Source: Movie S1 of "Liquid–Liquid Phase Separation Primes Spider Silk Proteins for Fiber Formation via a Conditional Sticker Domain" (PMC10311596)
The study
The authors use microscopy and native mass spectrometry to ask how protein sequence, ions and the terminal domains affect liquid–liquid phase separation of spider silk proteins (spidroins). They work in vitro with NT2RepCT, a chimeric mini-spidroin with a folded N-terminal domain, two repeat regions and a folded C-terminal domain.

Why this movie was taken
It belongs to the part on the repeat sequence, where tyrosine and arginine residues were exchanged. It shows purified protein in solution, no cells: the YF variant, with repeat-region tyrosines replaced by phenylalanine, after 30 min in 0.5 M potassium phosphate. It is listed as light microscopy; the frames are greyscale, a single panel, without labels, and no fluorescent marker is named for this movie. The round objects are protein droplets. There are 39 frames; frame interval, total duration and scale are not given, and no clock or scale bar is visible in the frames shown.

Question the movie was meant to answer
How do the droplets of this variant look and behave over time at this stage?

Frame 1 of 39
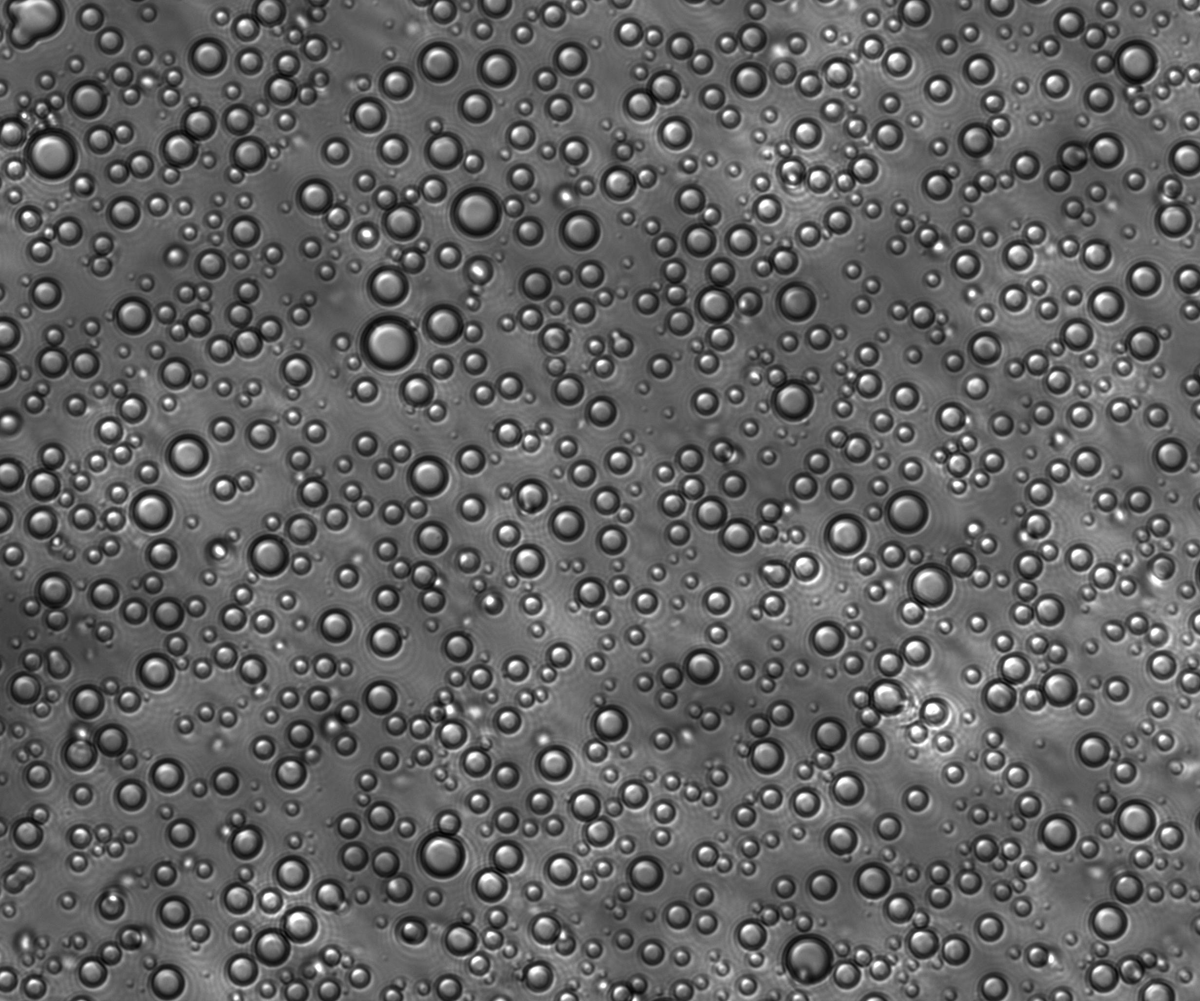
The YF mini-spidroin has separated into protein-rich droplets within a dilute solution, and after 30 min in phosphate the two phases coexist. Each NT2RepCT chain carries two disordered repeats, with polyalanine and glycine-rich stretches, between folded terminal domains. From other work, the C-terminal domain is a constitutive dimer, while the N-terminal domain dimerises mainly when pH falls, as in the silk duct. Phosphate salts the protein out, favouring weak contacts between chains over contacts with water. Tyrosine can stack on arginine and hydrogen-bond through its hydroxyl; phenylalanine keeps the aromatic ring but loses that hydroxyl, so this variant tests what the hydroxyl adds to condensation and droplet fluidity.

The droplets stand out without label because dense protein refracts light more than its surroundings. Nearly all are round, so surface tension has shaped them, as expected for liquids, though a droplet that hardened after rounding would look the same. Their wide size range suggests earlier growth, probably by fusion. Many neighbours appear to touch yet keep separate outlines, and a few bodies are lobed, including one at the field's corner: possibly slow or arrested fusion, or simply overlap at different depths. Only later frames can show whether they still move, merge and relax.

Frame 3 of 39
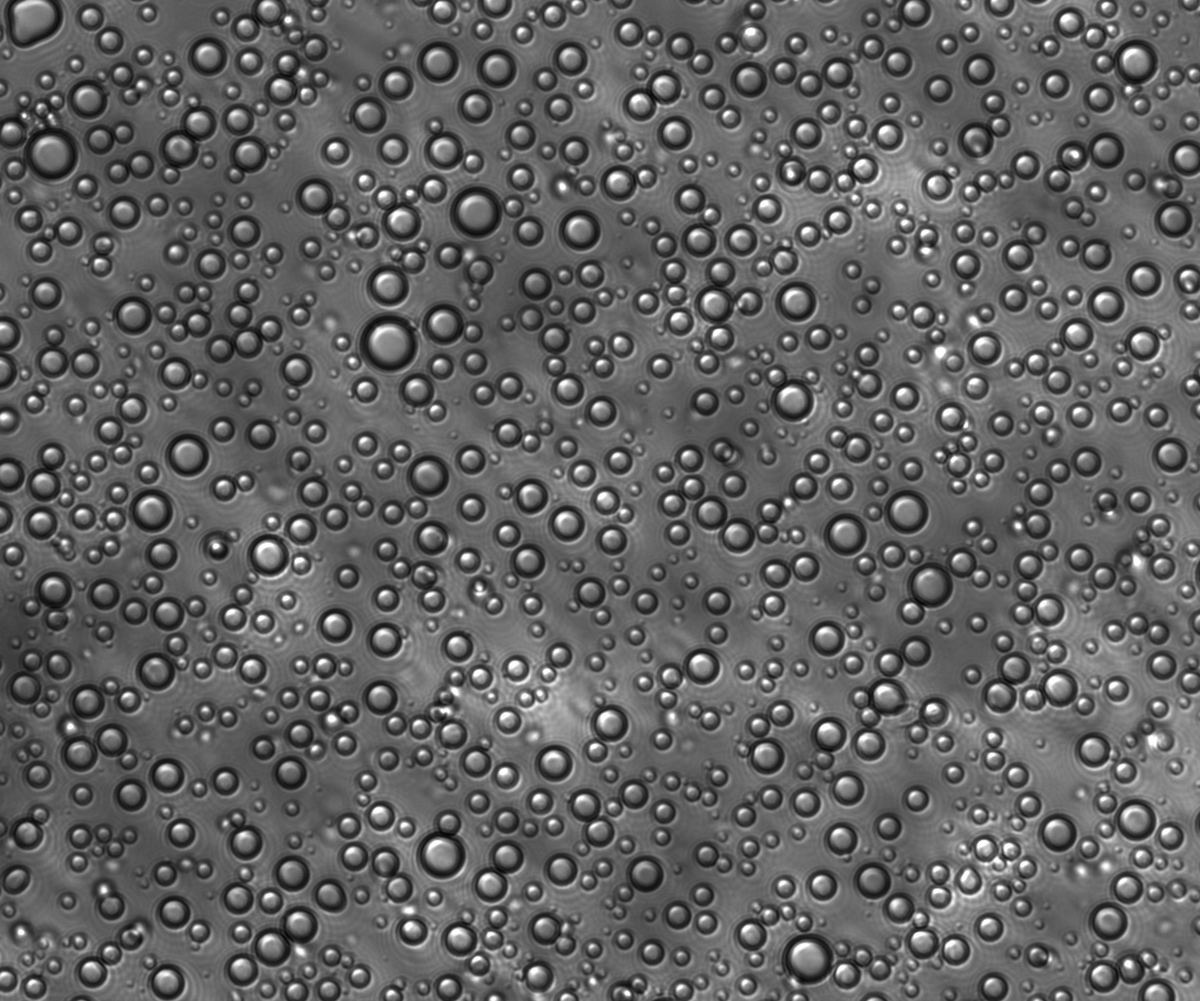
The YF droplets are still liquid enough to fuse and relax. The lobed body at the field's corner pulls in its protrusions step by step into a smoother, more compact outline, and two small lobed bodies near the same side become round or oval. This favours the first note's slow fusion over arrest or simple overlap. Surface tension is probably pulling the merged protein toward the smallest surface while the dense phase's viscosity slows it. That requires contacts between chains to break and re-form, so losing the tyrosine hydroxyl has not locked these droplets solid. Without a frame interval or scale, viscosity cannot be estimated.

Most droplets keep their place and size, probably because they have settled on the glass, and many touching neighbours stay separate. Contact alone therefore does not ensure prompt fusion; a thin film of dilute phase may still separate them. Blurred bright spots shift between frames, probably droplets still drifting above the settled layer and able to supply new partners.

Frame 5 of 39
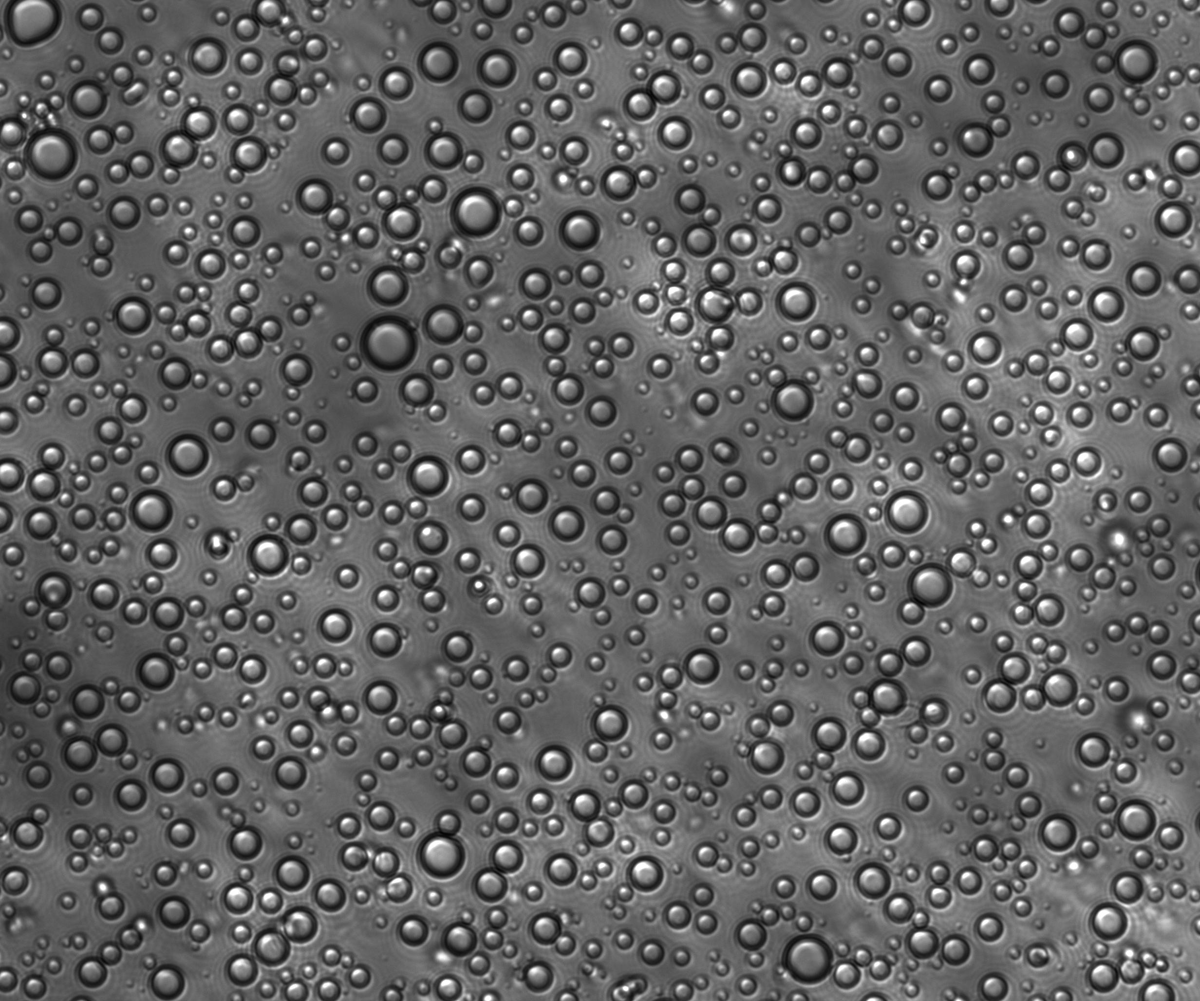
The YF dense phase keeps flowing after fusion, and a drifting droplet now joins the settled layer. Near the corner body, a blurred droplet that has come up against a small settled one shares a dumbbell outline with it one frame step ago, and the pair is now a short rod. The dilute phase above can therefore supply fusion partners. Older bodies finish rounding, the smaller ones first: near the lower edge a small teardrop-shaped droplet becomes round within one step, and an oval at the field's side also ends up nearly round, while the much larger corner body needs every step to smooth its blocky outline into an oval. Surface tension relaxing a viscous liquid predicts this order, although ageing of individual droplets could also make them differ. The chains' contacts therefore still rearrange without the tyrosine hydroxyls.

Other blurred droplets above the layer move in the same direction by similar steps, so a gentle flow of the dilute phase probably carries them rather than diffusion alone. The droplets beneath hold their places, supporting the idea that they rest on or stick to the glass. Touching clusters there still keep their separate outlines, so contact alone is not enough for prompt fusion.

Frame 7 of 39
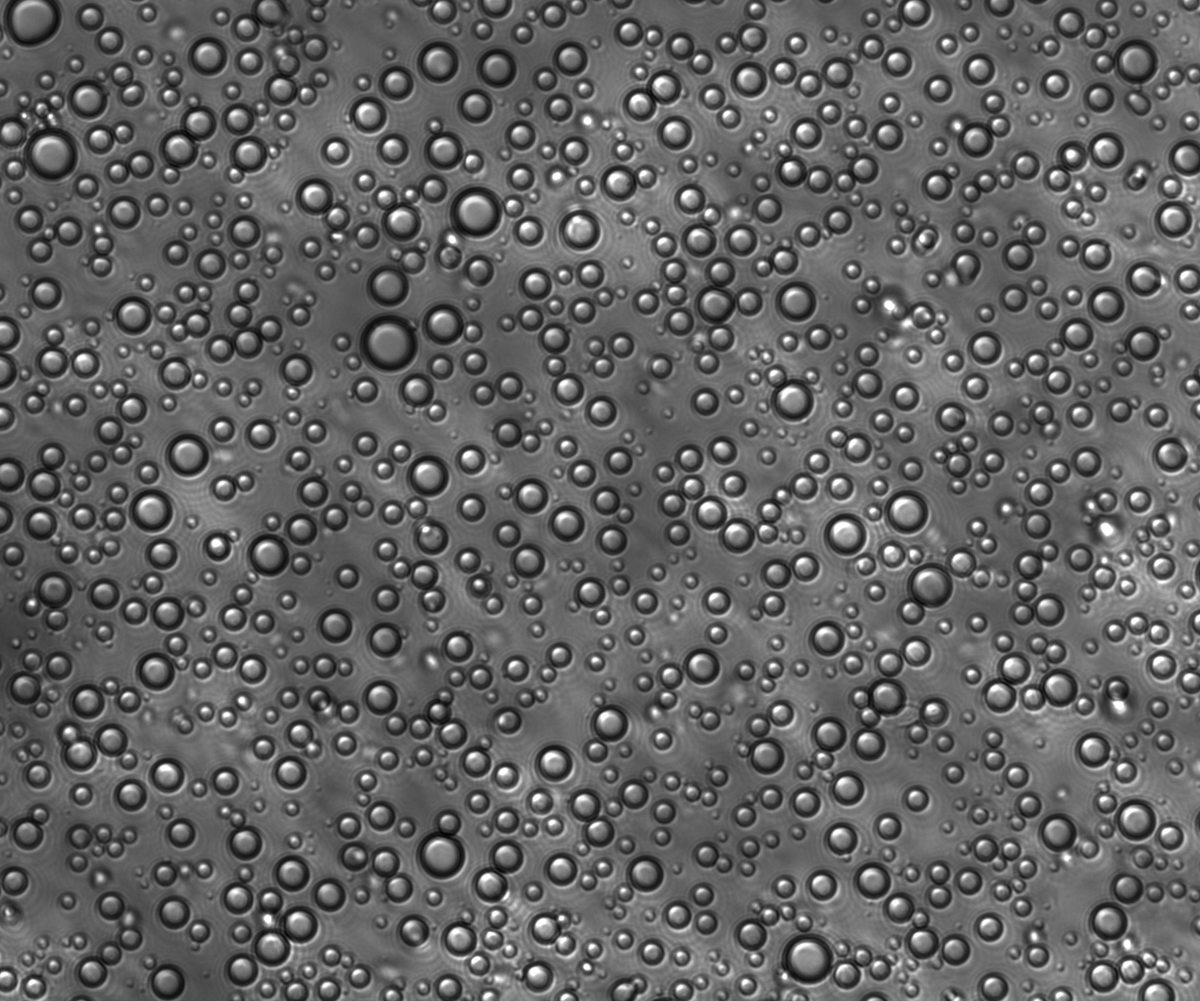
The YF droplets continue to merge and relax, mainly as small, local events within a settled population. A lobed droplet right of centre loses its pointed shoulder and becomes round, while the corner body smooths a little further. Their different speeds again fit surface tension working against viscosity, so the dense phase still flows without the repeat tyrosines' hydroxyls. Higher up, a round droplet becomes pear-shaped and stays so for at least two frames; it has probably joined a small neighbour and not yet rounded, though a droplet overlying it is not excluded.

Blurred droplets above the layer keep drifting the same way, supporting a gentle current in the dilute phase. Some pass over settled droplets without fusing: one large droplet gains a temporary bright centre, and a confused outline in a central cluster resolves into a single round droplet. Overlap can therefore mimic fusion, and only lasting shape changes count. Most touching neighbours remain separate, so coarsening is still slow.

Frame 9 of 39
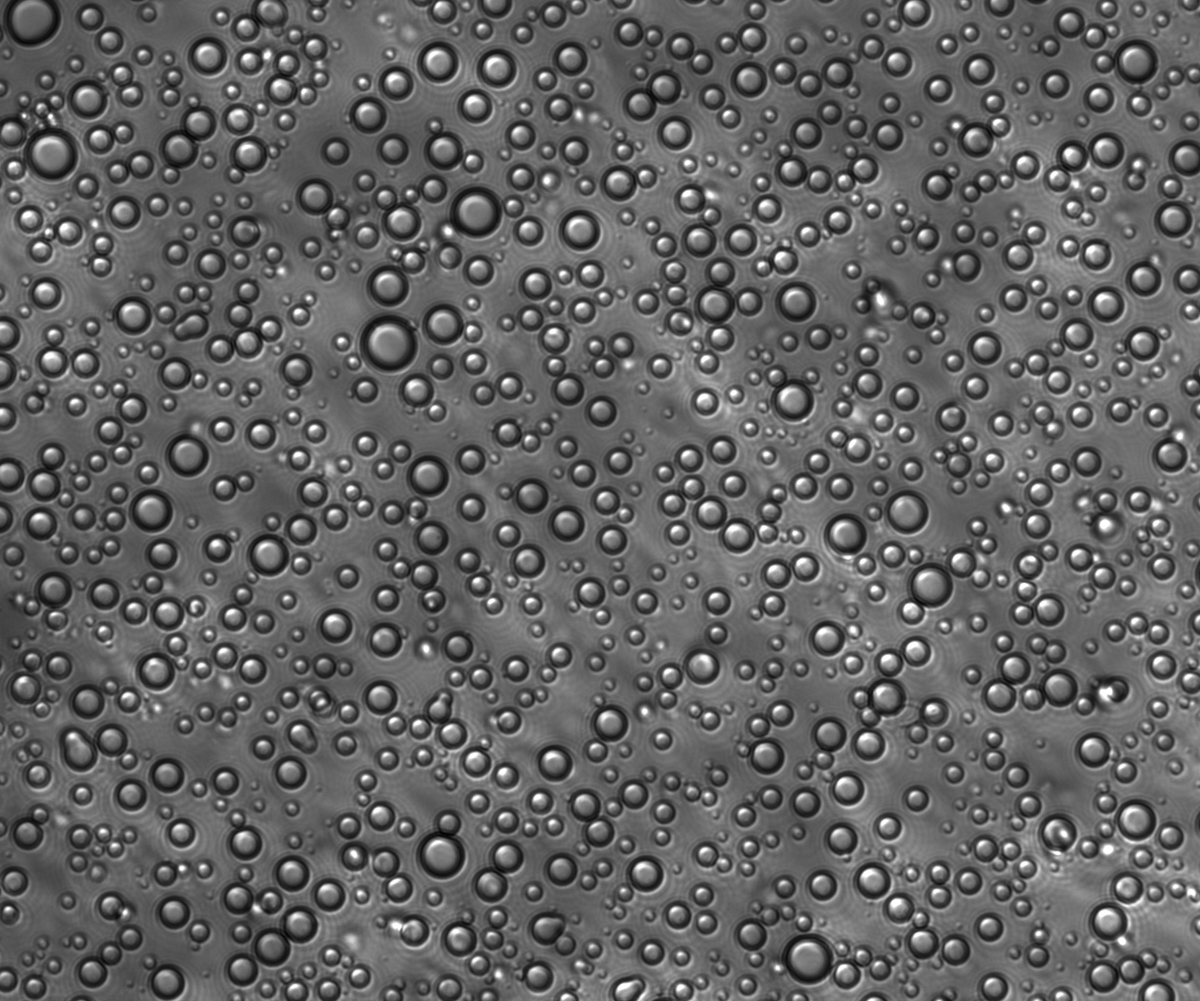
The YF droplets are still coalescing, and several neighbours on the settled layer now share one outline. Toward the lower left, a droplet and the small one touching its upper edge have become a single pear-shaped body, and to its right a close pair has become one smooth oval. Both small partners looked brighter and less sharp just before, so they had probably only recently settled from above. Farther up on the same side, two small adjacent settled droplets form a dumbbell. Touching neighbours can therefore start to fuse at this stage, probably once the thin film of dilute phase between them drains and ruptures. The partly rounded shapes would then be the dense phase flowing under surface tension, although the dumbbell could still be overlap.

The pear-shaped droplet noted earlier is now round and slightly wider than before, which favours a completed fusion over a visitor moving off. Not far from it, a settled droplet overlain by a bright body turns egg-shaped, then round, and ends up nearly a fifth wider, so that visitor has probably been absorbed. The large droplet with the temporary bright centre, by contrast, is clear again at the same size, so its visitor probably passed over, although a droplet this large would barely widen on absorbing a small one. Most contacts remain unfused, so film rupture probably still limits coarsening.

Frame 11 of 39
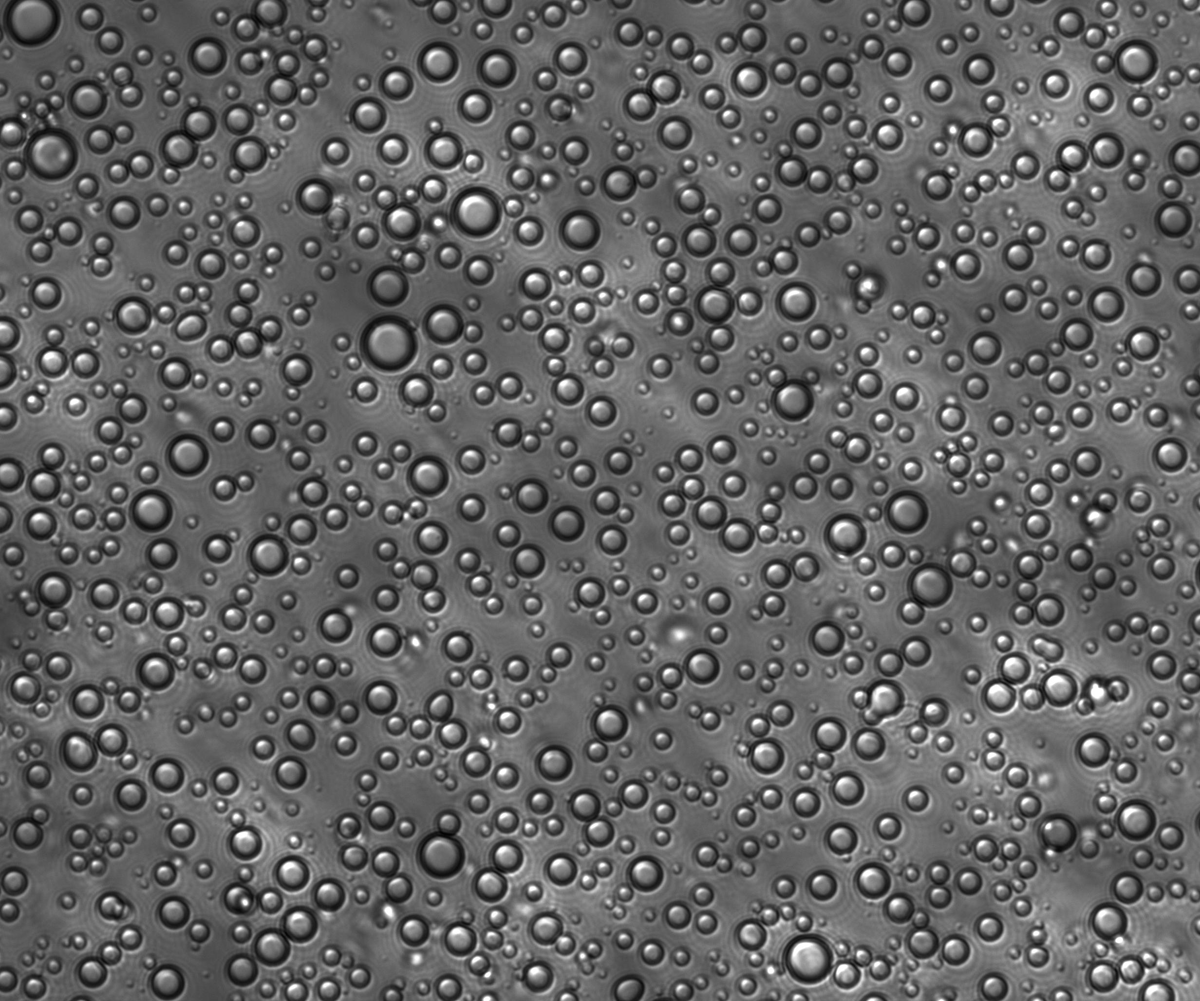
The YF droplets that had begun to merge now finish relaxing, so these contacts were true fusions. The dumbbell left of centre loses its waist and contracts into a short, smooth oval without either half moving off, which makes the overlap considered in the last note unlikely. Below it, the pear-shaped body draws in its upper lobe until it is only slightly elongated, while its smaller oval neighbour becomes nearly round. Surface tension is probably driving this flow, with the dense phase still fluid enough to complete most of it within two frame steps.

A new fusion also begins toward the lower right: two small droplets that touch but look separate join into a peanut-shaped body. The droplets around them, although in contact, keep their own outlines, so fusion seems to start at random times, as expected if the film between droplets must rupture first. Without the repeat tyrosines' hydroxyls, the protein therefore still coalesces and flows, one pair at a time.

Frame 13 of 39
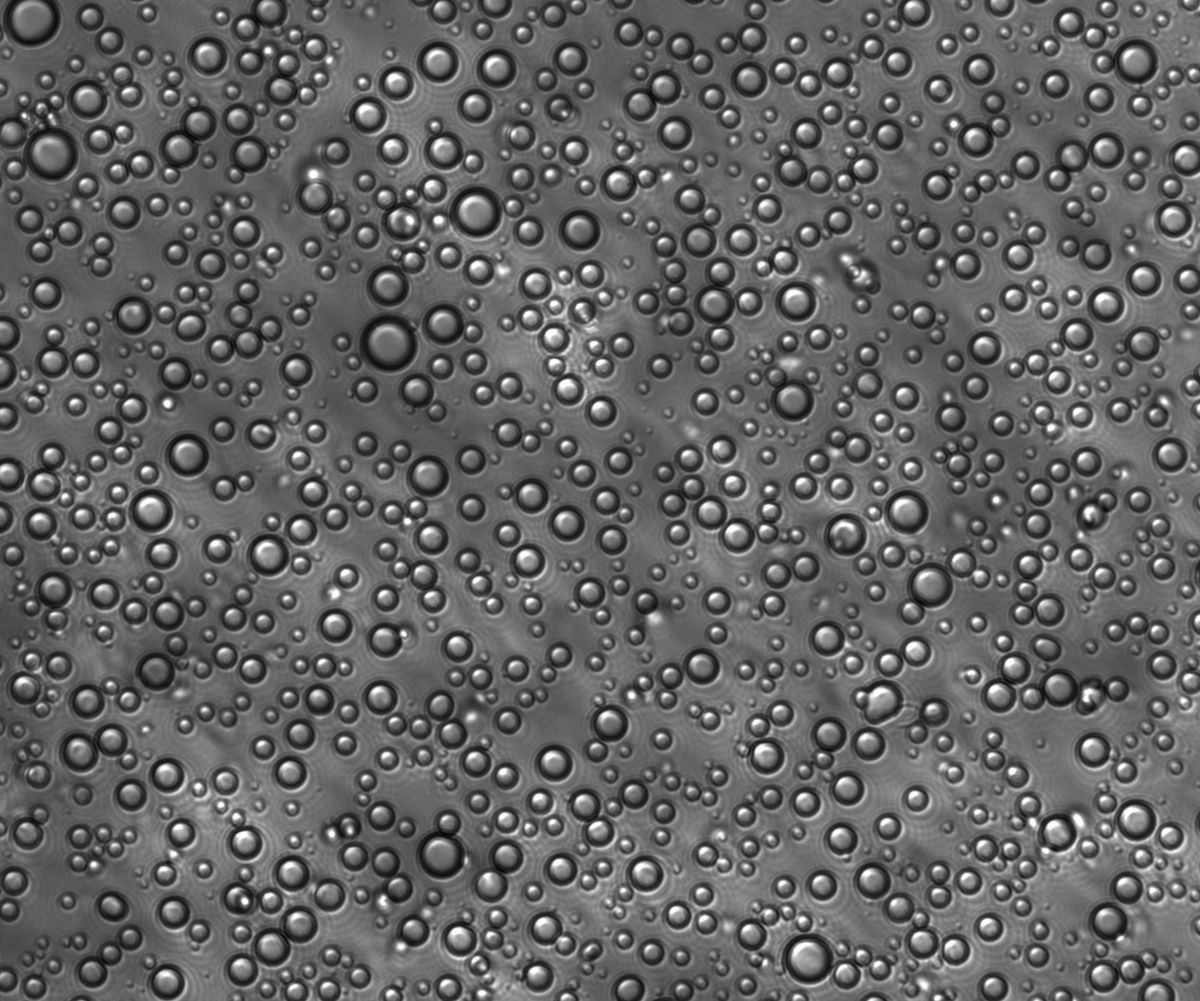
The YF droplets keep cycling through fusion and rounding, and the fusions already under way go furthest. The peanut-shaped body toward the lower right loses its waist in one frame step and is a compact oval by the next, confirming that it was a true merger. The former dumbbell and the pear-shaped body on the other side are now nearly round. This repeated relaxation fits a viscous liquid pulled together by surface tension, and it shows no obvious hardening so far.

New pairs also join. Just left of the peanut's cluster, a larger droplet takes in the small one at its lower edge and becomes pear-shaped, while a second small neighbour still keeps its own outline. Near the lower left, a touching group becomes an oval, probably another fusion. One droplet can thus merge with one contact and not another, supporting the idea that each interface must break separately. Temporary marks over other droplets probably come from drifting droplets overhead.

